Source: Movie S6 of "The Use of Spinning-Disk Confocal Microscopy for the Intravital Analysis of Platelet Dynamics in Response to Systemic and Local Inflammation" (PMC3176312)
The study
The authors develop ways to label platelets inside living, anaesthetised mice and film them by spinning-disk confocal microscopy in liver, brain, muscle and ear, with and without inflammation caused by LPS (a bacterial product).

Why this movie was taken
It shows the liver of a mouse given LPS (1 mg/kg, intravenously) 4 h before imaging, in three dimensions over time. Platelets were labelled by intravenous PE anti-CD49b (rendered red, looking orange-red here); this antibody also labels rare NK cells, which are larger and fainter. Neutrophils were labelled with Alexa Fluor 647 anti-Gr-1 (rendered blue). Successive z stacks (planes 0.5 µm apart, 20× objective) were turned into 3D opacity models, seen here obliquely as solid surfaces on a grey background; vessel walls are not shown. Single panel. Grid 25.7 µm. The small printed clock is blurred but appears to run from 0 to about 2 min 42 s.

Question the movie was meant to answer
In the liver after LPS, where are platelets in three dimensions relative to neutrophils, and does this change over time?

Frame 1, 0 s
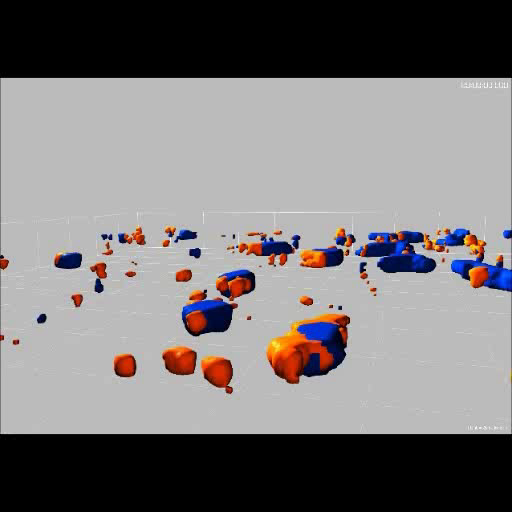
This is the liver's sinusoidal circulation, where blood creeps through capillaries barely wider than a neutrophil, past thin endothelium and resident Kupffer cells. In a healthy liver most platelets simply pass through. From other work, LPS acting through TLR4 makes neutrophils lodge in sinusoids, largely by CD44 binding endothelial hyaluronan, and platelets then settle on them, a pairing that can provoke neutrophil extracellular traps and help capture bacteria. The movie asks whether platelets sit on these neutrophils in depth as well as in projection, and whether they stay.

Four hours after LPS, the tissue already holds many Gr-1-positive neutrophils, several elongated, probably because narrow vessels (not shown) confine them. CD49b-positive platelets are attached unevenly: the nearest neutrophil is coated across several faces, others carry a patch at one end or side, and a few look bare from this angle. Platelet signal also lies apart from any neutrophil, probably stuck to endothelium or Kupffer cells, or caught while passing. The larger separate bodies could be platelet clusters or occasional NK cells, since surface rendering hides the fainter staining that would distinguish them. Platelet-neutrophil association is therefore established; one time point cannot show how stable it is.

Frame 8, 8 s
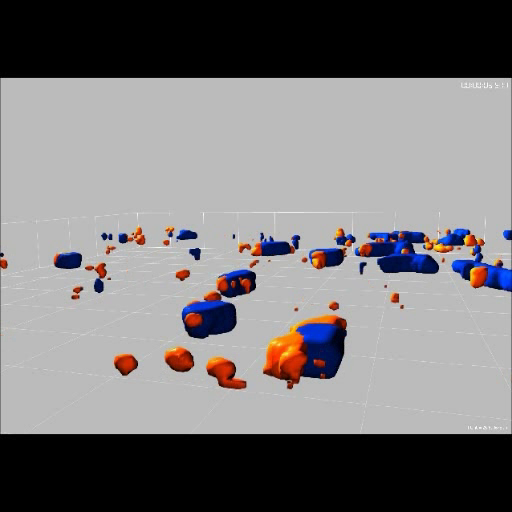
The neutrophils hold their positions while the platelet layer on them rearranges, so the neutrophils behave as firmly lodged cells and part of their platelet coating as a looser, exchangeable layer. Between two successive stacks, about 7 s apart, every large Gr-1-positive body stays in place, but the nearest neutrophil loses most of the CD49b signal across its exposed side and keeps the bulky cluster at one end. Loss is shared widely: the second neutrophil thins to a small end patch, the third to a few separate spots, and two distant neutrophils shed much of theirs, while another distant one gains a patch.

Platelets probably detach in sinusoidal flow where contacts are few, while clusters resist because platelets also bind one another. Thin layers hovering around the rendering threshold could mimic some of this loss, especially as it strikes several cells at once. Several small platelet bodies vanish or appear elsewhere, as expected of passing cells, yet the three larger ones beside the nearest neutrophil remain, one now with a tail, suggesting that they too are anchored.

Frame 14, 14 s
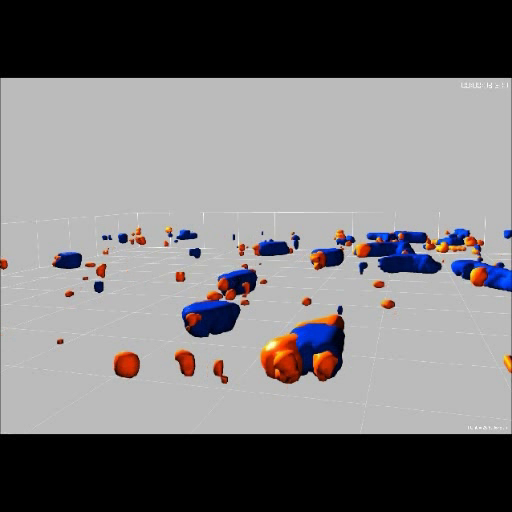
The nearest neutrophil now gains platelet signal, so its coating turns over in both directions rather than simply stripping away. Where only two small CD49b spots lay on its exposed side, a rounded body now protrudes, about the size of a few platelets at most. A platelet or small clump probably caught there from the passing blood, perhaps joining platelets already attached. Such capture is commonly mediated by platelet P-selectin binding neutrophil PSGL-1, though this movie does not test that. A platelet shifting along the cell from the end cluster is also possible, since one stack step cannot show its path.

That end cluster persists, as do the small patches on the next two neutrophils, and all the large neutrophils stay lodged. Of the three separate bodies nearby, however, the tailed one shrinks to a sliver and its neighbour narrows, which weakens my earlier suggestion that all three were firmly anchored; they may be shedding platelets.

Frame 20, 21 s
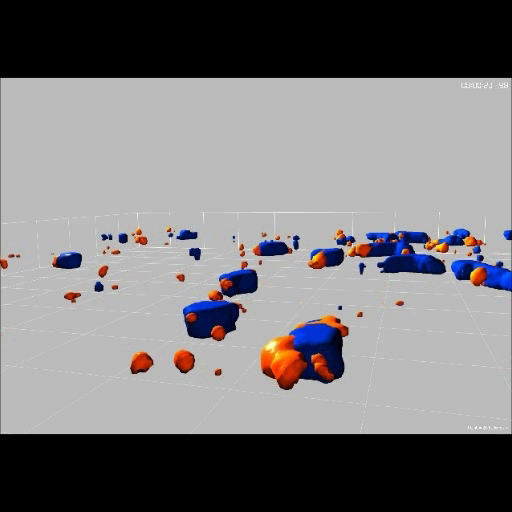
Platelets keep exchanging on lodged neutrophils, and each neutrophil does so on its own schedule. The second neutrophil gains a rounded CD49b body low on its exposed face, probably a platelet or small clump caught from the blood, while the one behind it loses several spots and keeps its end patch. On the nearest neutrophil, the body that arrived last time shrinks to a thin beaded strip, so that attachment was partly short-lived, or the platelets flattened or rearranged.

The end cluster changes outline but persists. Several other neutrophils also keep platelets at the end facing the same way. That end may lie downstream: in a companion movie of LPS-treated liver from the same study, platelets slide over neutrophils and gather in unstable aggregates at the downstream edge. A small offset between channels could exaggerate this bias.

Among the separate bodies, the sliver dwindles to a speck, but its neighbour fills out again, so its earlier narrowing was not steady shedding. Smaller bodies still come and go, consistent with passing platelets. In the distance, one elongated, mostly bare neutrophil starts to lengthen toward the neutrophil beside it.

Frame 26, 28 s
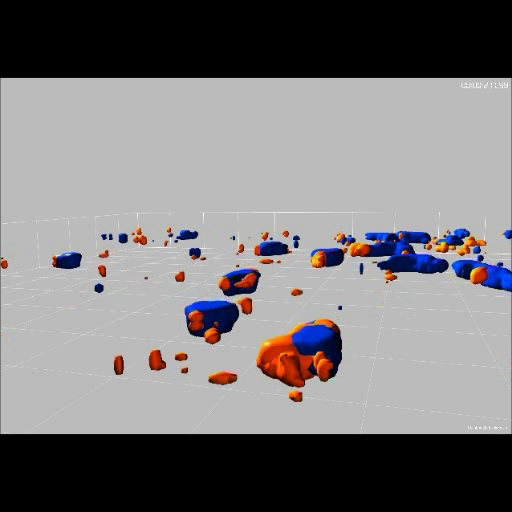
The three nearest neutrophils all gain platelets together, so capture outpaces loss on this group for now, and the separate schedules I described last time do not always hold. On the nearest neutrophil, the end cluster extends along the lower side toward the beaded strip, which thickens into lobes. Platelets already attached probably help hold newcomers, although spreading of the existing cluster could look similar. The second neutrophil's upper spot becomes a double body, while the rounded one caught low on its face stays, so that contact has lasted at least one more stack. The third gains an elongated patch across its face.

New CD49b bodies also appear beside these cells, perhaps because more platelets are passing through. The two larger separate bodies narrow at the same time, which argues against a uniform rise in detected signal. The nearest neutrophil's far-end patch thins, so turnover continues even during net gain.

Most neutrophils remain lodged, but the elongated distant one keeps lengthening: its leading end has moved very roughly 6 µm toward its neighbour since the start, while its rear has barely moved. It is probably crawling.

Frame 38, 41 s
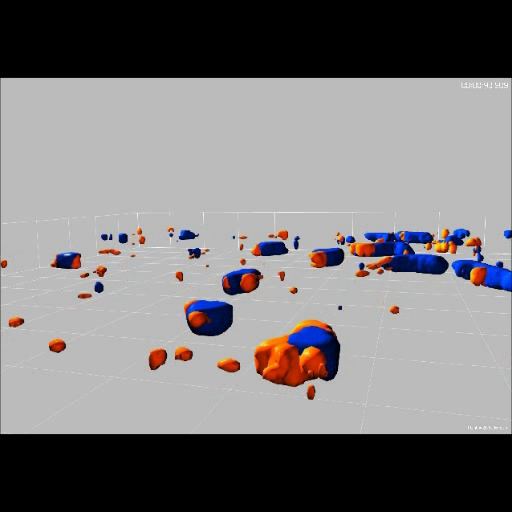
The nearest neutrophil loses and regains platelets within seconds while its end cluster persists, which supports a stable core with an exchangeable fringe. Its far lobes first break into small spots, then CD49b signal spreads along the lower side and joins a new rounded mass. Platelets probably detach and are replaced by others held by the cluster, though rearrangement of those already attached, or thin contacts crossing the rendering threshold, could look similar.

Longer and shorter contacts coexist on single cells. The second neutrophil's double body becomes one rounded patch that stays, while the platelet body low on its face stretches and disappears, perhaps pulled off by flow. The third neutrophil's new patch rounds up and remains as its end patch thins.

Recruitment also extends farther off: one distant neutrophil gains platelets at its opposite end. The elongated, mostly bare neutrophil pulls its rear forward after its earlier lengthening, and slender platelet bodies collect at that trailing end. Neutrophils concentrate PSGL-1 at the rear when they polarise (PMC2671458), so platelets may bind best there. The other large neutrophils stay lodged. Of the two larger separate bodies, one fragments and vanishes but the other endures, so only the latter still looks anchored.

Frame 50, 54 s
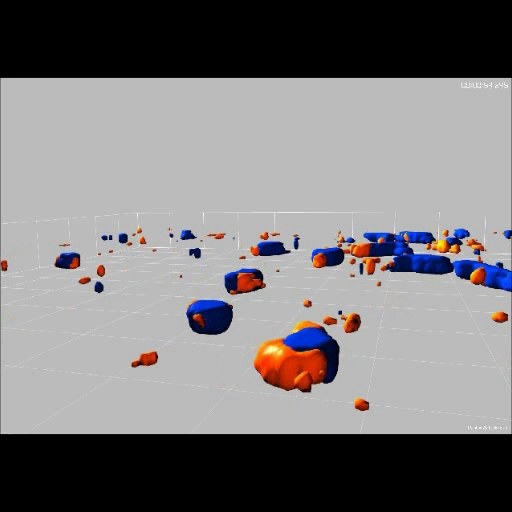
The nearest neutrophil's platelet cluster first contracts and then rebuilds into a thicker, smoother mass, so even this stable core changes size while staying attached. CD49b signal initially falls back to a low band, baring more neutrophil, and the patch on its upper edge shrinks to a spot. One stack later both recover, and the separate lobes merge over the end and lower side. Newly caught platelets probably pack between those already held; tighter packing or spreading could look similar, since the rendering fuses close neighbours.

Other neutrophils diverge again: the second one's rounded patch breaks into two spots and then a sliver, while the third one's patch widens toward its far end. The second neutrophil's patch, which I took as lasting, therefore looks short-lived.

The elongated neutrophil reaches its neighbour: the narrow gap between their Gr-1 surfaces closes, so the crawling cell now abuts or overlaps the other. Small platelet bodies still lie at and behind its trailing end, though in new shapes. The other large neutrophils stay lodged. The enduring separate body changes shape but remains near its site, so it still looks anchored, while other free bodies come and go.

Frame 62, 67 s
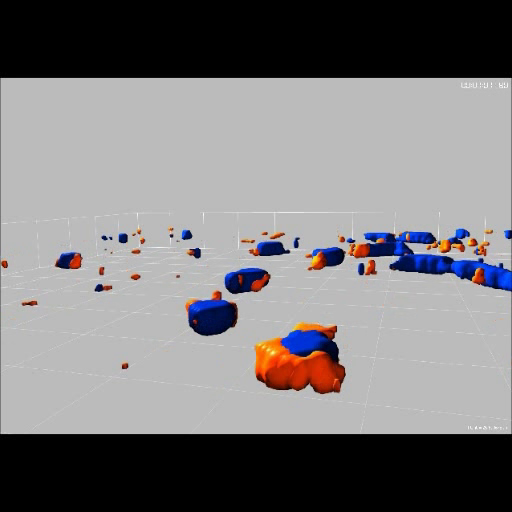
The nearest neutrophil's platelet coat opens and then closes over more of the cell, so even a thick, merged mass can be remodelled within one or two stacks. CD49b signal first splits into the persistent end cluster and a separate lobed strip, baring neutrophil between them. One stack later, a continuous scalloped band runs along the whole lower side to the far end. The scallops suggest several adherent platelets or small clumps side by side; newcomers probably filled the gap, though platelets spreading or shifting along the cell could also close it.

The second neutrophil loses its face patch but gains platelets at both ends and on top, while the third's broad patch breaks into a strip and a far-end patch. This weakens the one-end bias I noted earlier.

The separate body I called anchored shrinks to a speck, so most of that attachment was also temporary and probably washed away. The nearest neutrophil's upper patch, which now projects from the opposite side, more likely caught the loose bodies lying beside that edge. The elongated neutrophil stays pressed against its neighbour, and the other large neutrophils stay lodged.

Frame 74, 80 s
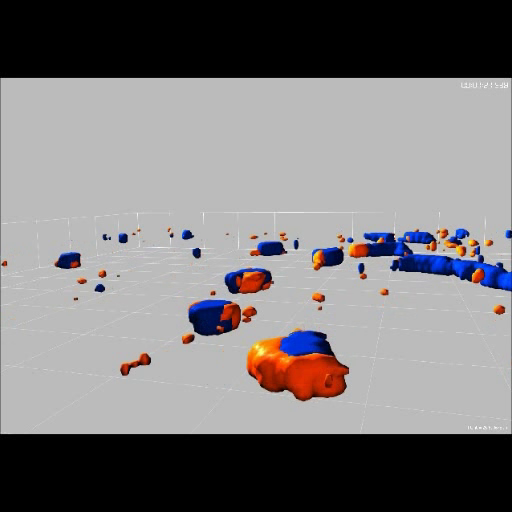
Platelets accumulate on the three nearest neutrophils at once, but the gain depends on the site: the nearest neutrophil thickens its lower coat while losing platelets from its upper edge. There, the CD49b-positive patch first breaks into knobs and then almost vanishes, so capture on that side was brief. Below, the scalloped band swells and smooths around the far end, probably as captured platelets fill gaps between those already held, although spreading or platelets shifting from the upper edge could contribute.

The third neutrophil's far-end patch broadens across its face and persists for another stack, nearly meeting the strip. The second loses its top platelets but gains a small lump that gives way to a larger end patch, with loose bodies beside it that may be arriving or leaving.

A distant neutrophil meanwhile loses most of its face patch, so recruitment is not uniform. Free bodies change with every stack. One, a dumbbell, forms close to where the separate body I called anchored had shrunk to a speck, so that site may catch platelets repeatedly; it could instead be one platelet moving during the scan. The large neutrophils keep their places, the elongated one still against its neighbour.

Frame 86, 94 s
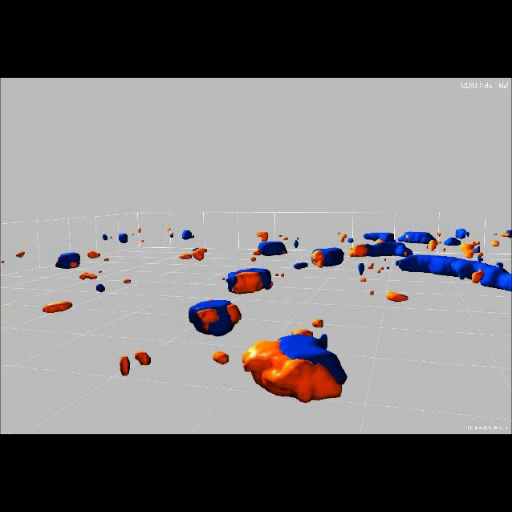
The nearest neutrophil keeps its thick platelet coat along the lower side but loses platelets from its far end, so this mass outlasts several stacks while its margin still turns over. The far-end knob goes first, then CD49b signal retreats and bares a strip of neutrophil, leaving a more lobed coat. Flow probably strips platelets with few neighbours more easily, though contraction of the mass could also pull its edge back. A body appears at the upper edge, then gives way to a smaller patch with a separate body beside it, possibly a platelet detaching.

The second neutrophil's end patch extends an arm across its face, which then separates into its own patch; the third's broad patch persists and smooths, suggesting firmer attachment.

The dumbbell becomes one compact body, then two near the same site, so those platelets were probably tethered together or to endothelium rather than one cell moving during the scan.

A slim Gr-1-positive spike now rises from the nearest neutrophil's upper edge, either a protrusion or a neighbouring fragment it touches. The large neutrophils otherwise hold their places, while a small Gr-1-positive body newly appears among them, perhaps part of a passing cell.

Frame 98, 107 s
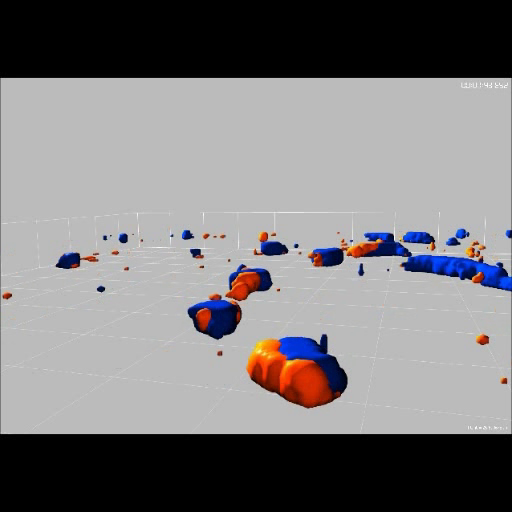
The nearest neutrophil's platelets regroup into two compact, rounded masses, so its coat is remodelled without coming off. A deep cleft first divides the CD49b signal, and the lobes then press together while the surface smooths. Platelets probably pack more tightly around two attachment sites, though loss of loosely held ones between them could look similar. The upper-edge patch shrinks to a knob and disappears, so attachment there stays weak.

The second neutrophil keeps a rounded face patch while its end patch thins. The third first shows a beaded strand at its far end, then its main patch extends a lobed tail beyond the cell toward the second. Newly caught platelets probably hang from those already bound, or the mass is being drawn out by flow. A distant neutrophil also gains platelets along its length.

The pair of free bodies dwindles to a speck and vanishes, so any tether was temporary. The small Gr-1-positive body also disappears, consistent with passing. The elongated neutrophil draws its rear forward again, roughly 4 µm, so it is still moving along its neighbour; that neighbour's platelet patch is now much smaller than at the start. The other large neutrophils stay lodged.

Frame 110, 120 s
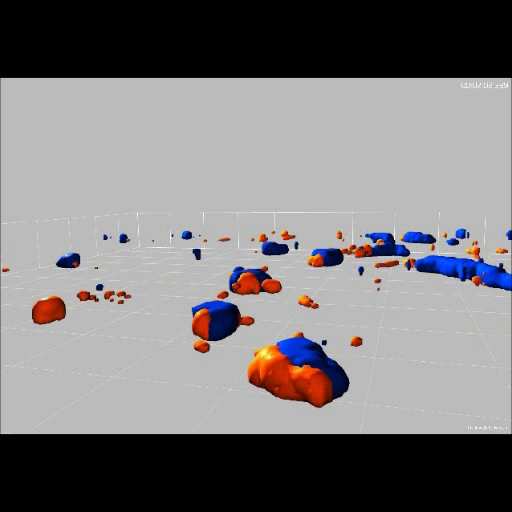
A large CD49b-positive body comes to rest in the tissue away from any neutrophil, first irregular and drawn out, then one stack later compact and rounded, very roughly 8 µm across against the grid. It could be a platelet clump lodging in a sinusoid, with the small bodies trailing beside it as its fragments or followers. Its size and rounding would equally suit an NK cell, which this antibody also labels.

The nearest neutrophil's cleft fills with CD49b signal and the two masses merge again, so the two attachment sites I proposed were probably not separate. A platelet body perches on its upper edge, then shrinks, as before. The second neutrophil's face patch turns ragged, then smooths over that end. The third loses its tail, which first separates as a rounded body, supporting shedding, while gaining a body at its opposite end. The distant neutrophil's coat breaks into beads.

The elongated neutrophil pulls its rear forward by roughly 6 µm within one stack, leaving a small Gr-1-positive fragment and several CD49b bodies just behind. A crawling cell probably released its tail there and shed platelets held on it. The other large neutrophils stay lodged.

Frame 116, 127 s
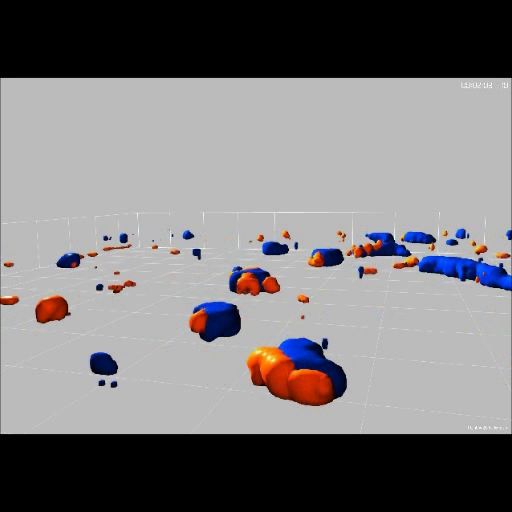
A Gr-1-positive body appears near the second neutrophil, with two specks beside it and no visible platelets. A neutrophil has probably just arrived in a sinusoid, or crept into the imaged depth, and been sampled only in part, since it looks smaller than the lodged cells; the specks may be other parts of the same cell. From this angle it lies close to the site where separate platelet bodies repeatedly lodged earlier, now empty for three stacks, so here platelets may have come first, although depth along the view is uncertain. One stack cannot show whether it has stopped.

The second neutrophil loses platelets: its end patch shrinks, and the bodies below it and at its opposite end vanish, so those contacts were weak. The third keeps its opposite-end body while its face patch hollows into an arch. On the nearest neutrophil, the merged mass rounds into broad lobes and the upper-edge platelet goes again.

The large CD49b-positive body stays nearly in place while its small companions rearrange. It is therefore probably held there, although an NK cell still fits. A CD49b body also remains just behind the elongated neutrophil's rear, where platelets were left last time.

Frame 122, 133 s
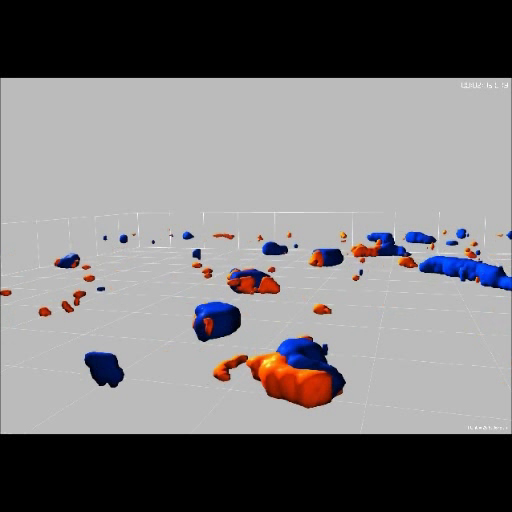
The Gr-1-positive newcomer holds its site for a second stack, so a neutrophil has probably stopped or slowed there, though it has not yet acquired visible platelets. It now looks larger and irregular, with two blunt projections where the specks lay, which supports the specks having been parts of the same cell, now perhaps spreading or more fully sampled as it moves into the imaged depth.

The large CD49b-positive body is gone from its site after three stacks, and a loose row of small bodies lies nearby. My reading that it was held there was therefore only briefly true. A platelet clump breaking up in flow fits best. An NK cell could have let go into the blood while unrelated platelets passed, but crawling is unlikely to have carried it out of sight in about 7 s.

The nearest neutrophil keeps its thick coat, but one end tapers toward a detached, curved CD49b strand. Linked platelets are probably being drawn off by flow, or a string is arriving. The second neutrophil's patch shrinks to a sliver, while the third's arch opens into a low patch that nearly meets its opposite-end body. The established large neutrophils barely move, and the platelet body behind the elongated one stays put.

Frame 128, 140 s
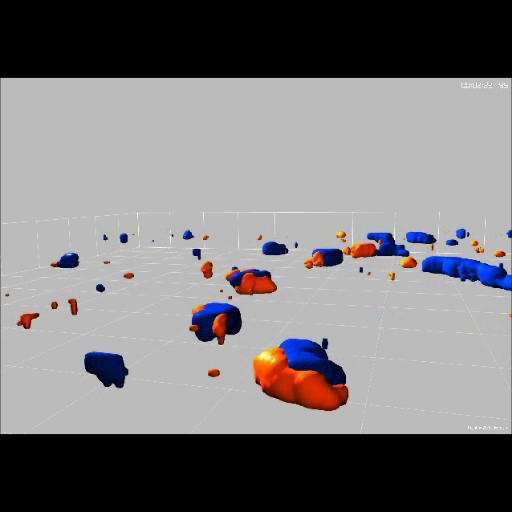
The nearest neutrophil keeps its platelet mass and regains coverage at the far end, so the loose connection seen last time did not lead to the coat being pulled away. The tapered end rounds into a bulky lobe and the curved CD49b strand is gone, leaving one small body near its former site. Some of the strand's platelets may have been drawn into the cluster while the rest broke off, though complete loss to flow and separate capture would look the same. The upper-edge platelet disappears again.

The second neutrophil regains platelets: its sliver lengthens into a body hanging below the cell, and patches form at its top and side. The third's low patch joins the opposite-end body, probably as platelets fill the gap.

The Gr-1-positive newcomer holds its site for a third stack with both projections, which fits arrest, yet it still has no visible platelets. Because it is still growing in the rendering, it may instead be creeping into the imaged depth, so its true arrival time is uncertain. The loose row of small bodies has rearranged, consistent with moving platelets. The neighbour that the elongated neutrophil abuts has now lost the last of its visible platelet patch, a slow decline since the start.

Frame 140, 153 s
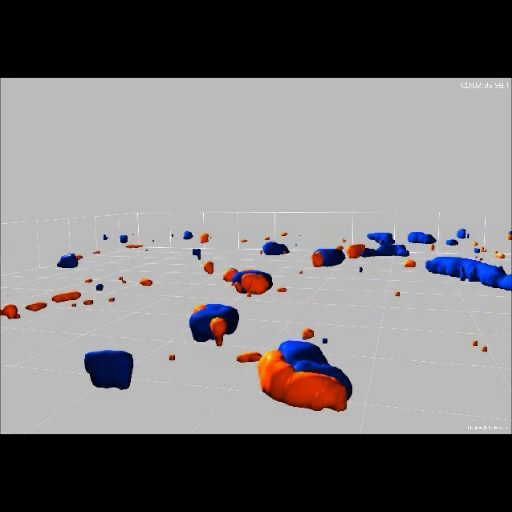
The nearest neutrophil's platelet mass briefly swells and then trims back, so its edge still exchanges platelets while the bulk holds. CD49b signal first covers more of the cell and pushes out a knob at the cluster end. One stack later the knob is gone and a slender separate body lies just beyond that end, probably platelets shed into flow, although an unrelated passing platelet would look the same.

The second neutrophil loses its side platelet but keeps the hanging body for two more stacks, a longer contact than most there. The third's patches stay merged and round up across its face, suggesting consolidation.

The Gr-1-positive newcomer holds its site for a fifth stack and fills out into a blunt block as its projections disappear. One edge stays fixed while the rest grows stack by stack, so it is either an arrested cell spreading or one still entering the imaged depth; either way it has no visible platelets.

Where small bodies were scattered earlier, several elongated ones now line up end to end, probably platelets travelling along one sinusoid. The elongated neutrophil's rear creeps forward slightly, and the platelet body left behind it remains, while the other large neutrophils stay lodged.

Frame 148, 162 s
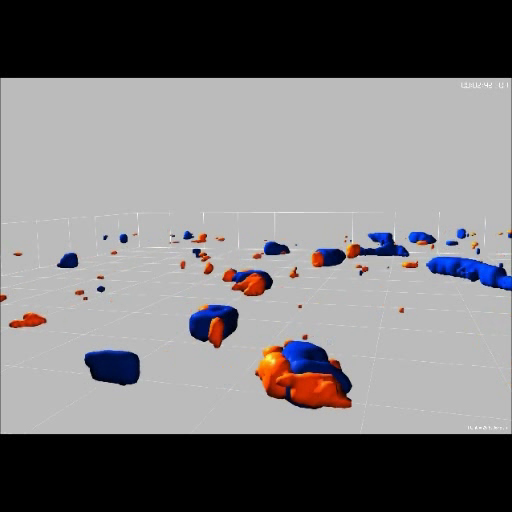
The nearest neutrophil's platelet coat loosens again while keeping most of its bulk, so even its smooth, packed state is temporary. The CD49b-positive mass becomes jagged and partly splits between end cluster and lower strip, exposing a narrow gap of neutrophil, while small platelet bodies appear along the upper edge and far side. The slender body beyond the cluster is gone and a small knob projects nearby; it may have been recaptured, which makes my shedding reading less certain, or washed away.

The second neutrophil keeps its hanging platelet body, now broader against the face, and the third's patch becomes lobed but stays attached. The Gr-1-positive newcomer elongates without leaving, so it is changing shape or still entering the imaged depth, and after six stacks (about 35 s) shows no platelets on its visible side. The aligned bodies have dispersed, as expected of moving platelets.

The elongated neutrophil's rear now lies very roughly 20 µm from its starting place, and the platelet body left behind it has kept near its site since 120 s. Over the whole movie, then, lodged neutrophils act as lasting anchors, carrying platelets unevenly on several faces with individual contacts often lasting only seconds, while at least one neutrophil crawls.

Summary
In the LPS-treated liver, neutrophils lodge in the sinusoids and act as lasting platforms on which platelets collect, rearrange and leave. At 0 s most large Gr-1-positive cells are already in place, some coated with CD49b-positive platelets and others nearly bare. The nearest neutrophil keeps a platelet cluster throughout: it is partly stripped at 8 s, builds a broad coat by 80 s, packs into rounded lobes at 127 s and is jagged again at 162 s. The third neutrophil is nearly bare at 21 s and largely coated on its visible side from about 80 s, whereas patches on the second often last only one or two stacks. Platelets probably come and go in flow, held partly by one another, although spreading and the rendering threshold could mimic some turnover. Not every neutrophil is fixed: one elongated cell advances on its neighbour, meets it at about 54 s and keeps pulling its rear forward. A new Gr-1-positive cell appears at 127 s and enlarges to 162 s without visible platelets.

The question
The movie answers this partly. Many platelets lie directly against neutrophils in depth as well as in projection, covering several faces of the nearest cell (0, 80 and 162 s), while others lie apart and mostly change between stacks. The association lasts throughout, but its extent and position change: compare the nearest neutrophil at 28, 80 and 127 s. The trend differs between cells: the third neutrophil gains, the elongated cell's neighbour loses its patch, and the second fluctuates. The movie cannot show whether touching surfaces are bound, which platelets are exchanged, or whether separate platelets adhere to endothelium or Kupffer cells. It has no untreated liver; a companion control movie shows fewer neutrophils and less adherent CD49b signal than an LPS one, which fits an LPS effect but is not a matched comparison.

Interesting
First, the elongated, mostly bare neutrophil moves. Its front extends during the first 28 s, then its rear follows, ending very roughly 20 µm from its start, or about 8 µm per minute. Platelets gather at its trailing end, and a CD49b body stays near the rear's former place from 120 to 162 s, perhaps shed with the tail. Meanwhile the neighbour's platelet patch dwindles and disappears by 140 s. I am fairly sure of the movement and unsure of the links. Tracking many cells, with CD44 and Mac-1 blockade compared, would test them, since CD44 rather than Mac-1 dominates sinusoidal adhesion in endotoxaemia (PMC4330908).

Second, several neutrophils, including two distant ones, keep platelets mainly at the end facing the same way for part of the movie. That end may be downstream, as in a companion movie of the same study, or rich in PSGL-1, which gathers at the rear of polarised neutrophils (PMC2671458). My confidence is low, because a channel offset would look similar and other neutrophils break the pattern. Multicolour beads, flow tracers and PSGL-1 staining would separate these.

Third, the newcomer stays visibly bare for about 35 s while established neutrophils carry platelets. Capture may need time, activation or suitable flow. However, it grows steadily from one fixed edge, so it may be entering the imaged depth rather than newly arrested, and it lies near a site where platelets lodged before it appeared. It is one cell. Deeper stacks and longer movies measuring time from arrest to first platelet, with P-selectin blockade, would test it.

